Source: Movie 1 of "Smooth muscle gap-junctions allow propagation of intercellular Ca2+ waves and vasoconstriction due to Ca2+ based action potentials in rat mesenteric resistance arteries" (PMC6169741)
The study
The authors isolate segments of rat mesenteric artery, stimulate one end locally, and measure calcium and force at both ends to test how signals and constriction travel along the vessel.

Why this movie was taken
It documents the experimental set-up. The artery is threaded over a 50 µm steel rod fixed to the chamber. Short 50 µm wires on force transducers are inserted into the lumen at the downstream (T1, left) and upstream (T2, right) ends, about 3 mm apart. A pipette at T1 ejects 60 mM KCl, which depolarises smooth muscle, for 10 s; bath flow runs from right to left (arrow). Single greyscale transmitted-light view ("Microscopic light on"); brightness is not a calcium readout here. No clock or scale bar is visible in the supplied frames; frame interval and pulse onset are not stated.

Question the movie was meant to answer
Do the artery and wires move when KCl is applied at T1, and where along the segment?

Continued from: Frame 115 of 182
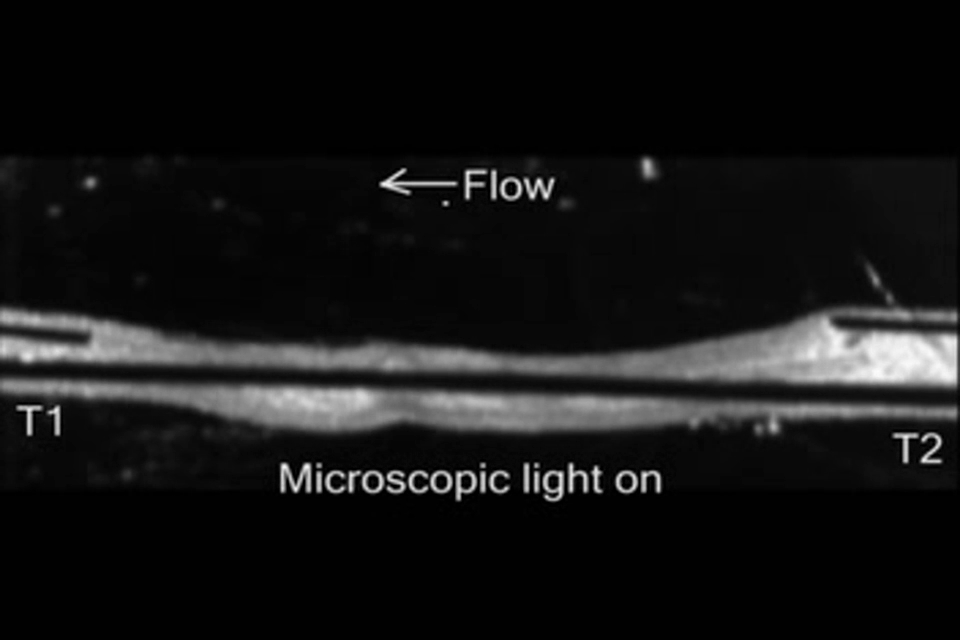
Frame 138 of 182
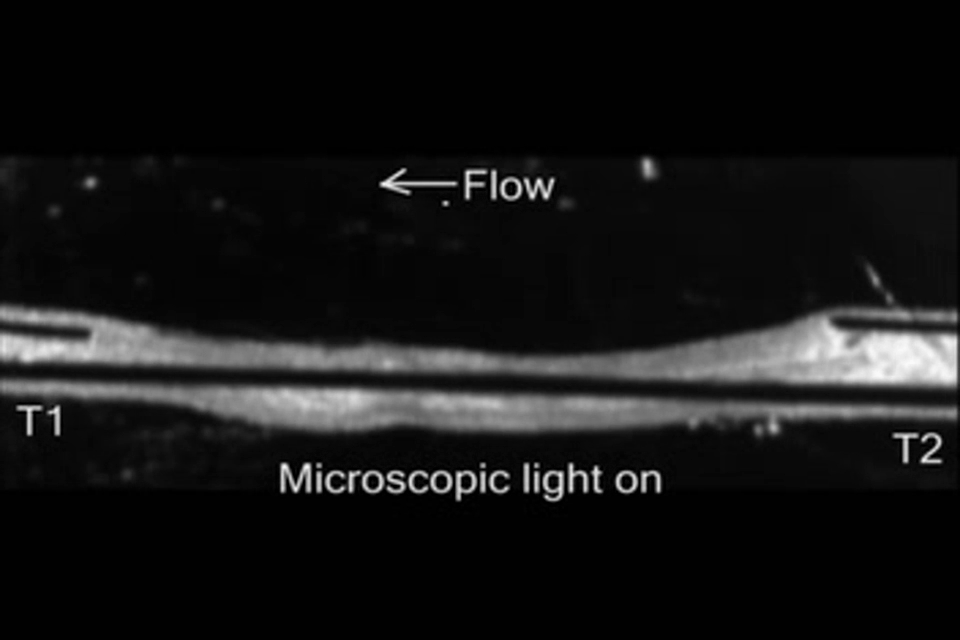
The smooth muscle at T1 is still relaxing, but more slowly. The wire keeps creeping away from the rod, adding about 14% to their distance over slightly more frames than the previous interval took to add a quarter. The bent wire has less recoil left as it straightens, and calcium may already be low, leaving myosin dephosphorylation and slow cross-bridge detachment to set the pace. Residual potassium among the cells, or viscous rearrangement of the wall, could also delay recovery. The wire stands at about two-thirds of its starting distance from the rod, so some force or deformation persists.

A pale line between the wire tip and rod becomes clearer, probably an inner-wall fold being pulled taut as the wire lifts. The mid-segment notch and the step beyond the wire soften further without moving toward T2, so this wall is recovering together with T1. The T2 wire stays almost still, giving no visible sign of a delayed mechanical response there.

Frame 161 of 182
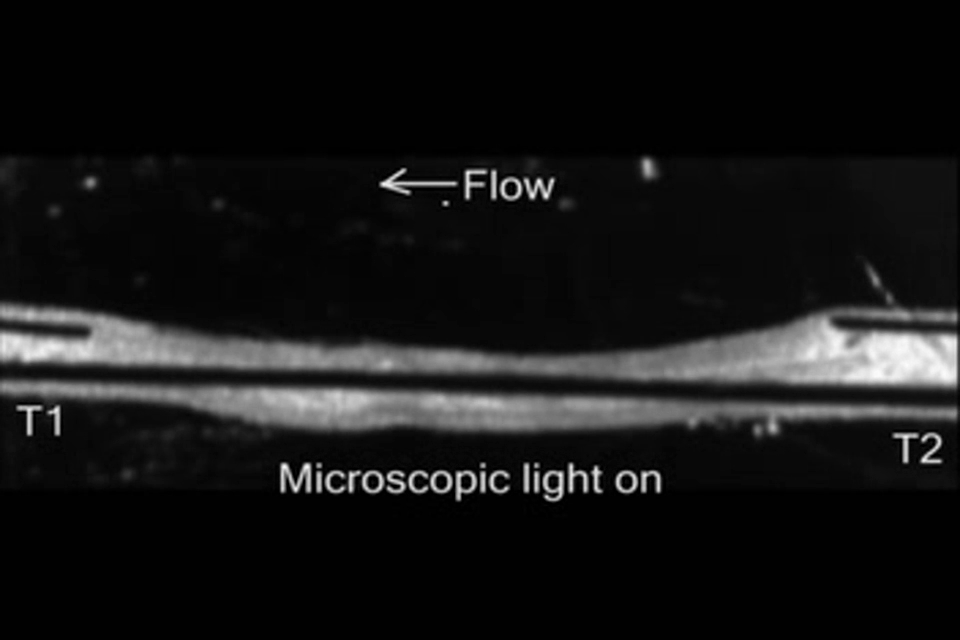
The smooth muscle at T1 is in the slow tail of its relaxation. The wire creeps away from the rod and adds only about 7% to their distance, a step barely visible between neighbouring frames, bringing it to nearly 70% of the starting value. Calcium has probably fallen ahead of this: in the calcium recording that appears to show the same segment, most of the T1 calcium signal is gone while much of the wall's inward shift remains. The remaining tension may then reflect slow myosin dephosphorylation and cross-bridges that detach slowly. Viscous recoil of collagen and elastin in the deformed wall could give the same creep, and this view cannot separate the two.

The mid-segment notch and the small hump opposite flatten a little further in place. Their continued fading alongside T1 supports a largely reversible buckle driven by contraction there, rather than a feature of the mounting. The T2 wire remains almost still, so any response conducted to that end has produced no visible shortening.

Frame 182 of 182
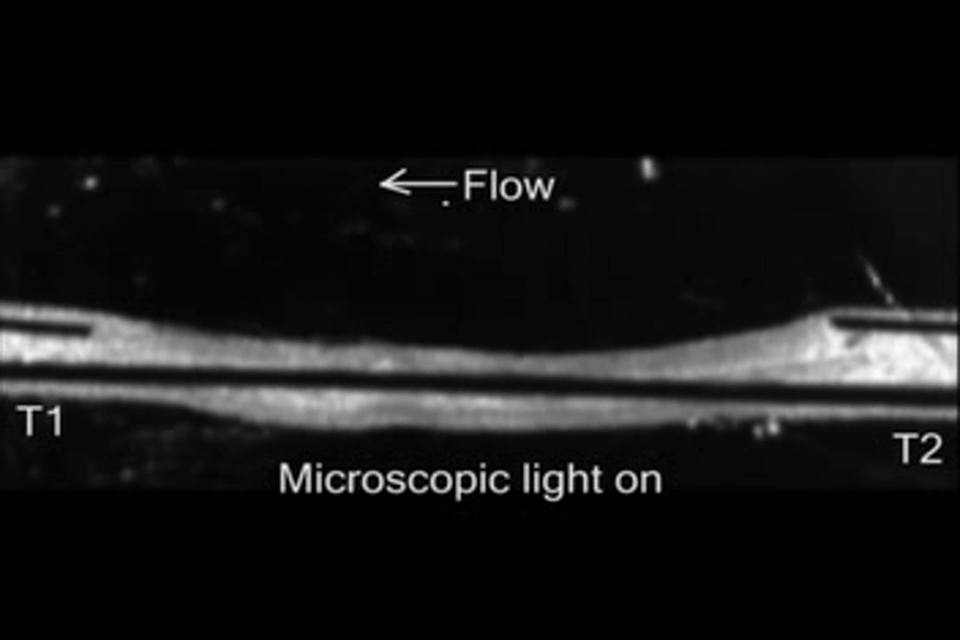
The smooth muscle at T1 has almost stopped lengthening visibly. Over the last 21 frames the wire edges away from the rod by only about 4%, and the movie ends with their distance at about 72% of the starting value. Slowly detaching cross-bridges or viscous recoil of collagen and elastin could hold this remainder. A small slip of the wall on its supports is also possible, and only a longer recording could show whether recovery completes.

The mid-segment notch and the step beyond the wire persist faintly, with little further softening, so reversal of the buckle is partial here too.

Across the whole movie, the T1 ring tightens and partly reopens, the tube narrows over roughly the first quarter of the way to T2, and the wall beyond it slides and buckles. The T2 distance never changes by more than a few percent, and that small change follows the bending rod rather than a pull on the T2 wire. Visible shortening is therefore local. Conducted depolarisation or small isometric force at T2 would need electrical and force recordings to detect.

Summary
Smooth muscle cells circle this artery, and when they shorten, they pull the T1 wire toward the rod. KCl should depolarise them, letting calcium enter and activate myosin; only the resulting movement is visible here. The KCl label spans frames 25–95. Equating it with the 10 s pulse would give 0.14 s per frame, but that timing is doubtful, so frames are the safer clock.

The wall is quiet before the label. The T1 wire starts to move at frames 28–29. Muscle at T1 shortens quickly, halving the wire-to-rod distance by frame 47, then slows and reaches its greatest shortening at frames 66–73, at one third of the starting distance. Wire and rod then nearly touch in this view, so this limit may be force balance or partly a mechanical stop. Relaxation starts near frame 74, while the label is still on, and slows later; at frame 182 the distance is about 72% of its starting value. Nearby free wall narrows, and a notch with an opposite hump forms mid-segment. The T2 wire hardly moves.

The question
The movie answers this clearly for visible movement. The artery and wire move at T1: frames 28–37 show onset, frames 66–73 greatest closure, and frames 74–182 partial reopening. The free tube narrows from T1 to about a quarter of the way to T2. Beyond that it keeps its width, but it kinks mid-segment and wall near T2 slides toward T2, by roughly 20 µm if the rod is 50 µm wide. The rod bends toward the T1 wire. This brings the rod and T2 wire at most 2–3% closer, with no pull on the T2 wire itself. Progressive movement, opposite motion of wire and rod, and gradual recovery favour muscle contraction over a push from the jet.

The movie only partly addresses signal travel. Conducted depolarisation or small isometric force at T2 would be invisible. A calcium recording from the same study, apparently of this segment, shows the calcium rise staying near T1.

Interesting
1. The notch forms roughly 40% of the way from T1 to T2 and deepens almost in place, well beyond the narrowed stretch and, in the calcium recording, beyond the calcium rise. It is probably a passive buckle, made as T1 contraction pushes free wall along the rod. I am confident that it is not a ring constriction, and less sure of the mechanics. Tracking marks on the wall, or repeating the pulse with the free wall held straight, would test it.

2. Relaxation begins about 20 frames before the label ends. In the calcium recording, the label is about a third as long in frames, although contraction rises over a similar number of frames, and relaxation follows the label. A label that outlasts the ejection is therefore a strong possibility; different frame intervals, fading KCl delivery or calcium channel inactivation remain open. Synchronised pump, dye, calcium and force records would settle it.

3. Recovery is slower than contraction and incomplete. In the calcium recording most of the T1 signal is gone before the wall recovers, which points downstream of calcium: slowly detaching cross-bridges, viscous collagen and elastin, or slip on the supports. The incompleteness is clear, the cause open. Longer recording, repeated pulses, and stretching the wall in calcium-free solution with a myosin inhibitor would help.

